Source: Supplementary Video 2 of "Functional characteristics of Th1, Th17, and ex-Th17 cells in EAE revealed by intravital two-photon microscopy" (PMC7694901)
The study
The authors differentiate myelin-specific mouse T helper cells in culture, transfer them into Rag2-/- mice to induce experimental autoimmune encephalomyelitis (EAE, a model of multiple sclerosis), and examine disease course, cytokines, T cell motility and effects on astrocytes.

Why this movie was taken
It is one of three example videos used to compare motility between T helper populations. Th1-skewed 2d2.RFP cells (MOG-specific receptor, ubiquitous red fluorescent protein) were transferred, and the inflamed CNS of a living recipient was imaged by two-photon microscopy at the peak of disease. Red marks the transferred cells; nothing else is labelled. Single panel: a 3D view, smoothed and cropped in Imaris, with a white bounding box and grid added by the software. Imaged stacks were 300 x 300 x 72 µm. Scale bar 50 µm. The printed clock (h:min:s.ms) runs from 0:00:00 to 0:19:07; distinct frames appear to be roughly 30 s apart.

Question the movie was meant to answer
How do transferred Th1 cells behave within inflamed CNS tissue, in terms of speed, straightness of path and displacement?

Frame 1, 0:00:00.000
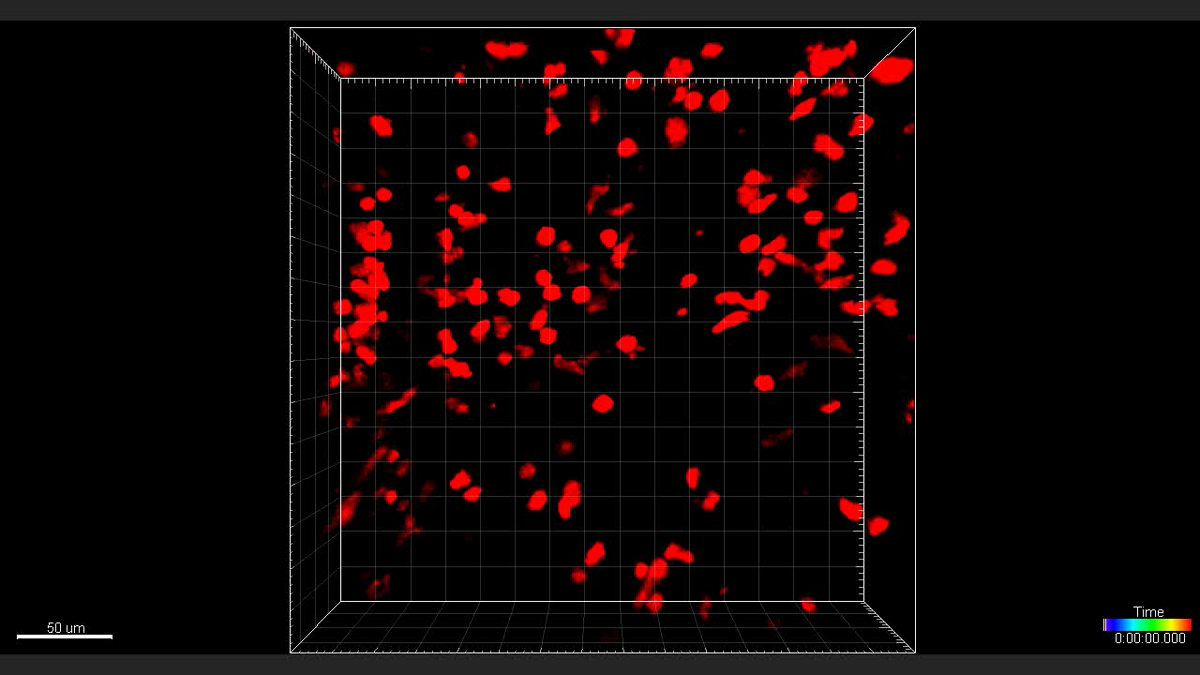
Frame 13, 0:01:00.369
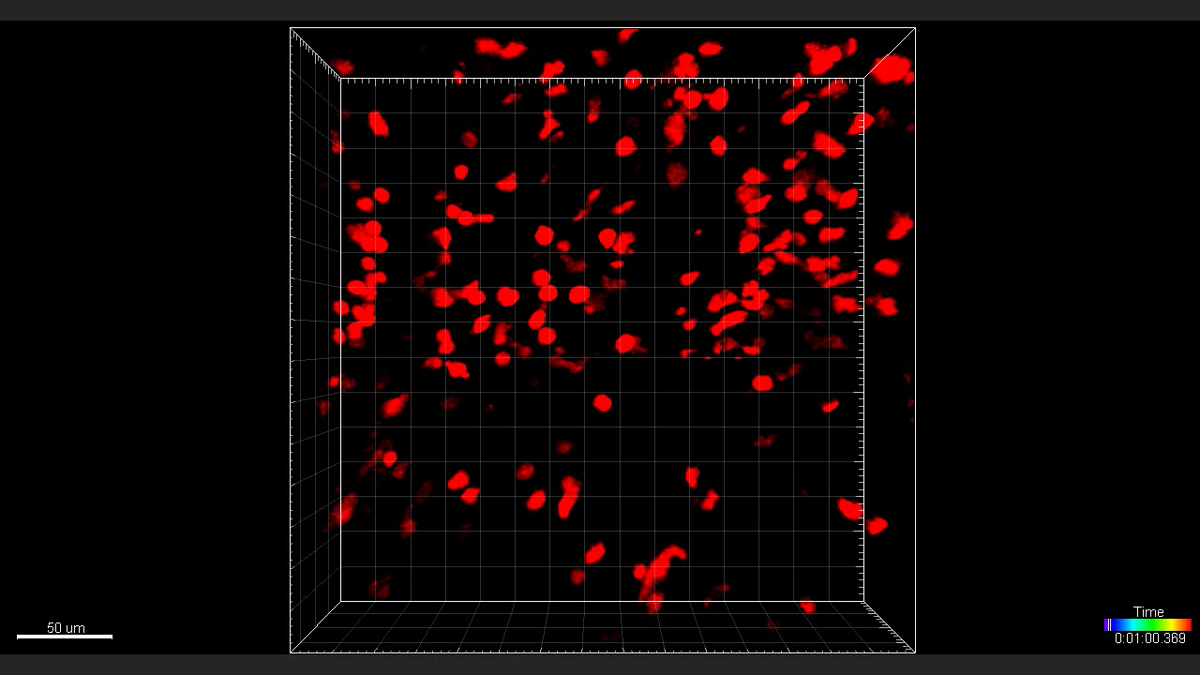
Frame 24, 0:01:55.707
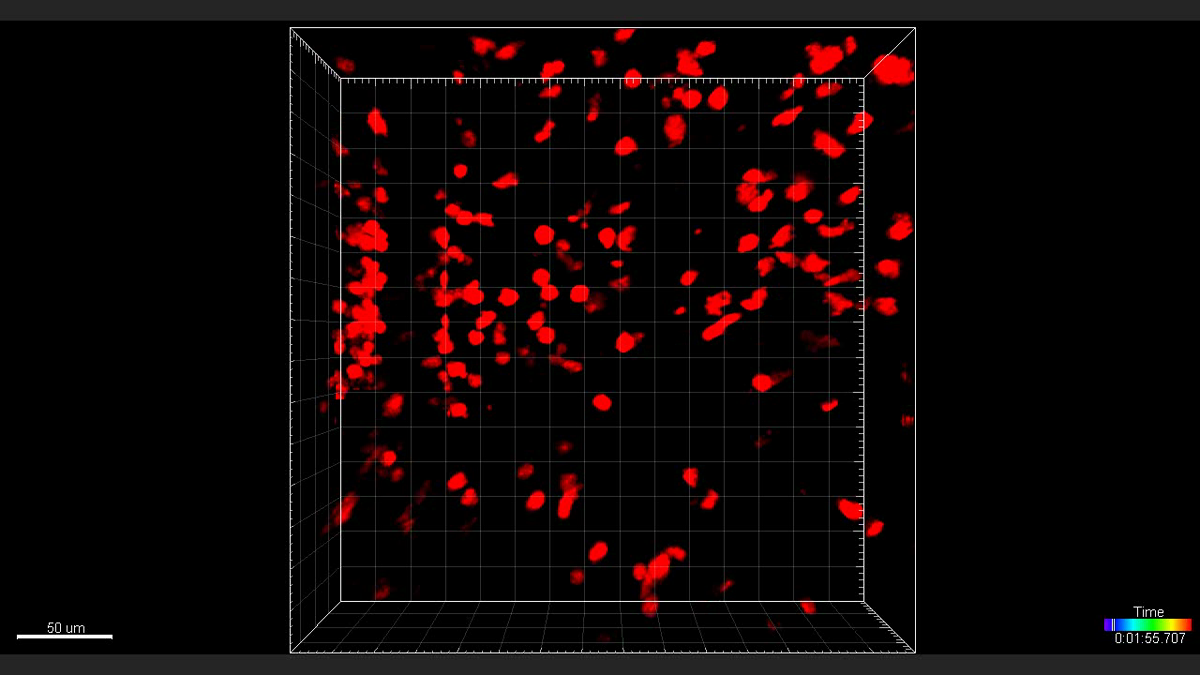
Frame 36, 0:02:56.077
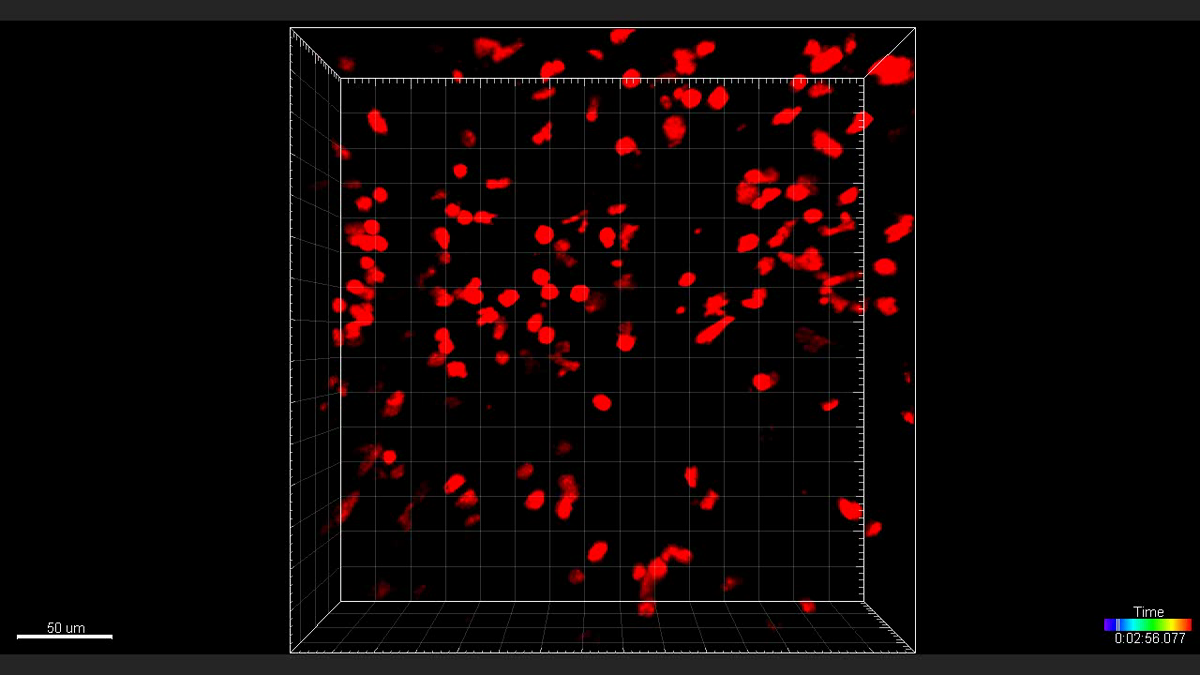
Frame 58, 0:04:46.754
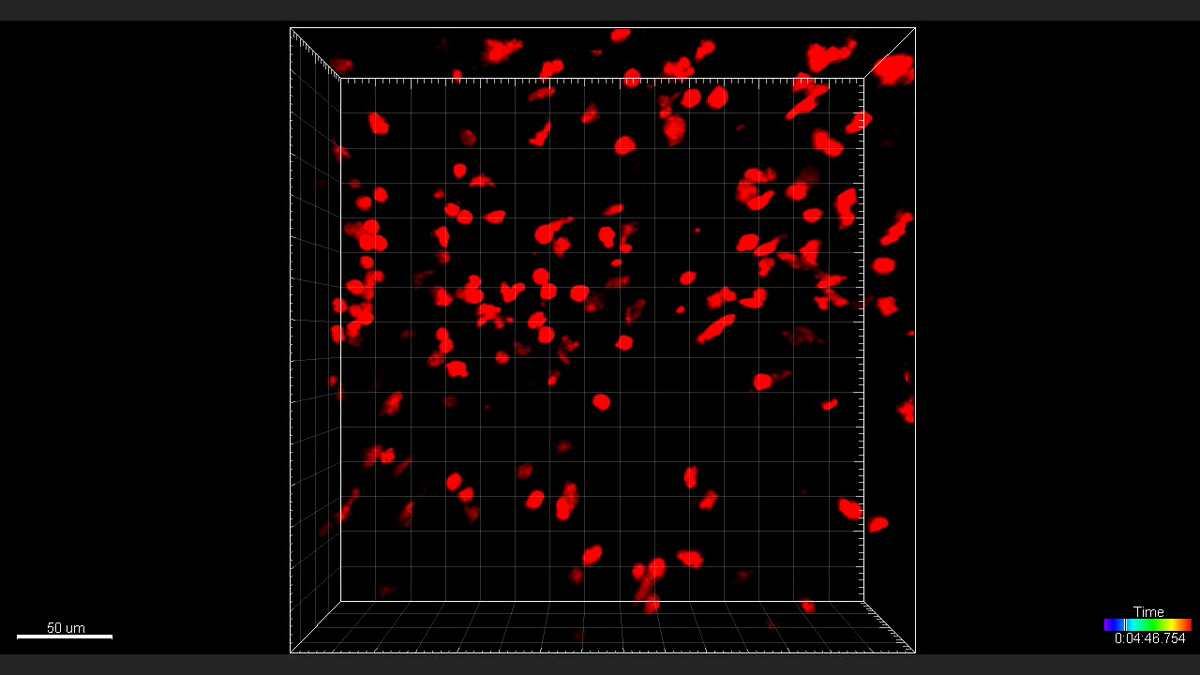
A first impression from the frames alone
Elongated Th1 cells share one oblique axis across the field, whether crawling, shuttling or nearly still. In the frames, many elongated cells tilt the same way, from lower left to upper right. The two shuttling cells slide along this axis, the thin cell below the central group crawls along it, and the upper left-centre crawler turns toward it. Faint streaks, probably at other depths, follow it too. Round neighbours stay round, so shear from scanning does not easily explain the tilt. Inference: an unlabelled structure such as parallel vessels, axon bundles or matrix fibres may set both cell axis and path. Directions along the axis differ, so this would be a bidirectional track rather than a chemotactic gradient. Some cells in the dense right-hand group and the upright curved pair at the end do not fit. The notes treat each mover separately and give no common axis. Orientations were judged by eye.

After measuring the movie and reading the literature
T cells in inflamed nervous tissue share an axis
In three movies of inflamed mouse nervous tissue, a majority of the stretched T cells (136 of 200 tracked) lie within 30 degrees of one common line per field, and their larger moves tend to follow it in both directions, for a reason that the movies cannot show.

T cells take the shape of the spaces they squeeze through, so a shared orientation can hint at architecture that was never labelled. The first reader saw elongated Th1 cells tilting from lower left to upper right. Measurement supports the core and corrects the details.

Of 71 elongated Th1 tracks, 46 lie within 30 degrees of one axis, where chance gives about a third; 16 lie nearly across it. The axis, 27-30 degrees, beats a null in which each local patch is randomly rotated. Alignment grows with elongation and is missing in the roundest cells. Synthetic unaligned cells under the same grid show none, and a planted bias is recovered.

The axis is not uniform across the field. Lower-right cells are unaligned and lower-left cells are steeper. Perspective in the rendered box explains part of this, but a constant axis survives its removal. The dense right-hand group, listed as an exception, fits.

Moves favour the axis too: 34 of 51 larger Th1 moves over three intervals, with no preferred direction among steps. But this is not independent evidence. Cells lying off the axis step along their own length (30 of 39 steps), rarely along the common axis (7 of 39), and start-to-end displacements are not clearly axial. The safer statement is that cells tend to be oriented alike and move lengthwise; a shared "track" is not shown.

Both other movies repeat the pattern with their own axes: 55 of 73 ex-Th17 tracks and 35 of 56 tracks in the IL-17 reporter movie, where red marks all Th17-skewed cells; GFP-positive cells there also align. All three axes lie near image x. A standard mounting could cause this, and a scanner or breathing effect is not fully excluded: near-round cells are not stretched, but Th1 steps in the same time point agree slightly more than chance (p=0.064).

The likeliest cause is local tissue structure. It is untested: no vessels, axons or fibres are labelled, and no passage I found names the imaged region. The paper reports speed, displacement rate and straightness, and no orientation; its superimposed Th1 tracks spread widely.

The nearest known result is PMC6813462: Th1 cells run both ways along the spinal leptomeninges while Th17 cells move more radially. PMC3206448 shows naive T cells following fibres in inflamed brainstem. What is left as new is modest: alignment of cell shape in fields of both Th1 and Th17-derived cells, one movie each. Raw stacks with vessel, axon and second-harmonic channels would decide it.

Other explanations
1. Perspective and optical stretching in depth, about 10% as sole cause. For: radial coefficients 0.09-0.21 in every movie, and it accounts for the main movie's strong upper-right and lower-left and absent lower-right. Against: the constant axis remains after the fit.
2. Scan distortion or breathing shake, about 13%. For: near-horizontal axes in all movies; step coherence in the main movie is slightly above chance (1.37 against 1.00, p=0.064, 20 time points), so shared shake is not ruled out there. Against: near-round tracks project only -0.015, 0.030 and 0.027 on the axis; consecutive moves correlate +0.43 to +0.53 (not drift-corrected); coherence in the other two movies is at or below chance (p=0.78, 0.95).
3. Chemotactic gradient, about 5%. Against: directed R=0.005-0.03 for all steps and steps >3 px in all movies. For: directed R rises to 0.27 in ex-Th17 steps >12 px, n=90, and 0.43 in only 8 Th1 steps.
4. Centroid noise along each cell's own axis: explains part of the step result (30 of 39 off-axis steps; round cells too few, n=5, or not significant, R=0.17 and 0.10). It cannot explain the shape axis and hardly explains 10 px net moves.
5. Chance or local clusters, about 7%: block-rotation and per-track tests argue against it.

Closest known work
PMC6813462 (passages opened), nearest: Th1 cells in the spinal subarachnoid space of EAE mice move along the rostro-caudal axis, parallel to the main central vein, in both directions, which its authors say does not indicate a chemotactic factor; Th17 cells there prefer radial movement. Same: two-way axial motion. Different: spinal leptomeninges, paths and not long axes, and a Th1-specific effect.
PMC3206448 (passages opened): in inflamed brainstem naive T cells partly follow second-harmonic fibres that cross neuronal processes at right angles; activated CD4 cells show vessel-associated movement. Same: structural guidance. Different: no shared field-wide axis reported in the passages read.
PMC5116921 (passages opened): review of scaffold-guided T cell motion.
Search hits not opened: PMC5387098, PMC4268825, PMC10151683.
Left as new: a shared shape axis within a field, seen in Th1 and also in Th17-derived fields.

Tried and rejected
Drift as cause: too small. Block-rotation null. Splits by roundness, quadrant, brightness and time. Radial fit with bootstrap. Segmentation-free correlation. Persistence and common motion. Synthetic controls. Per-track step test, three-interval moves, off-axis cells and GFP-positive subset. Rejected: steps as independent evidence for a track, since off-axis cells follow their own axis. Searches for white-matter guidance gave nothing closer.

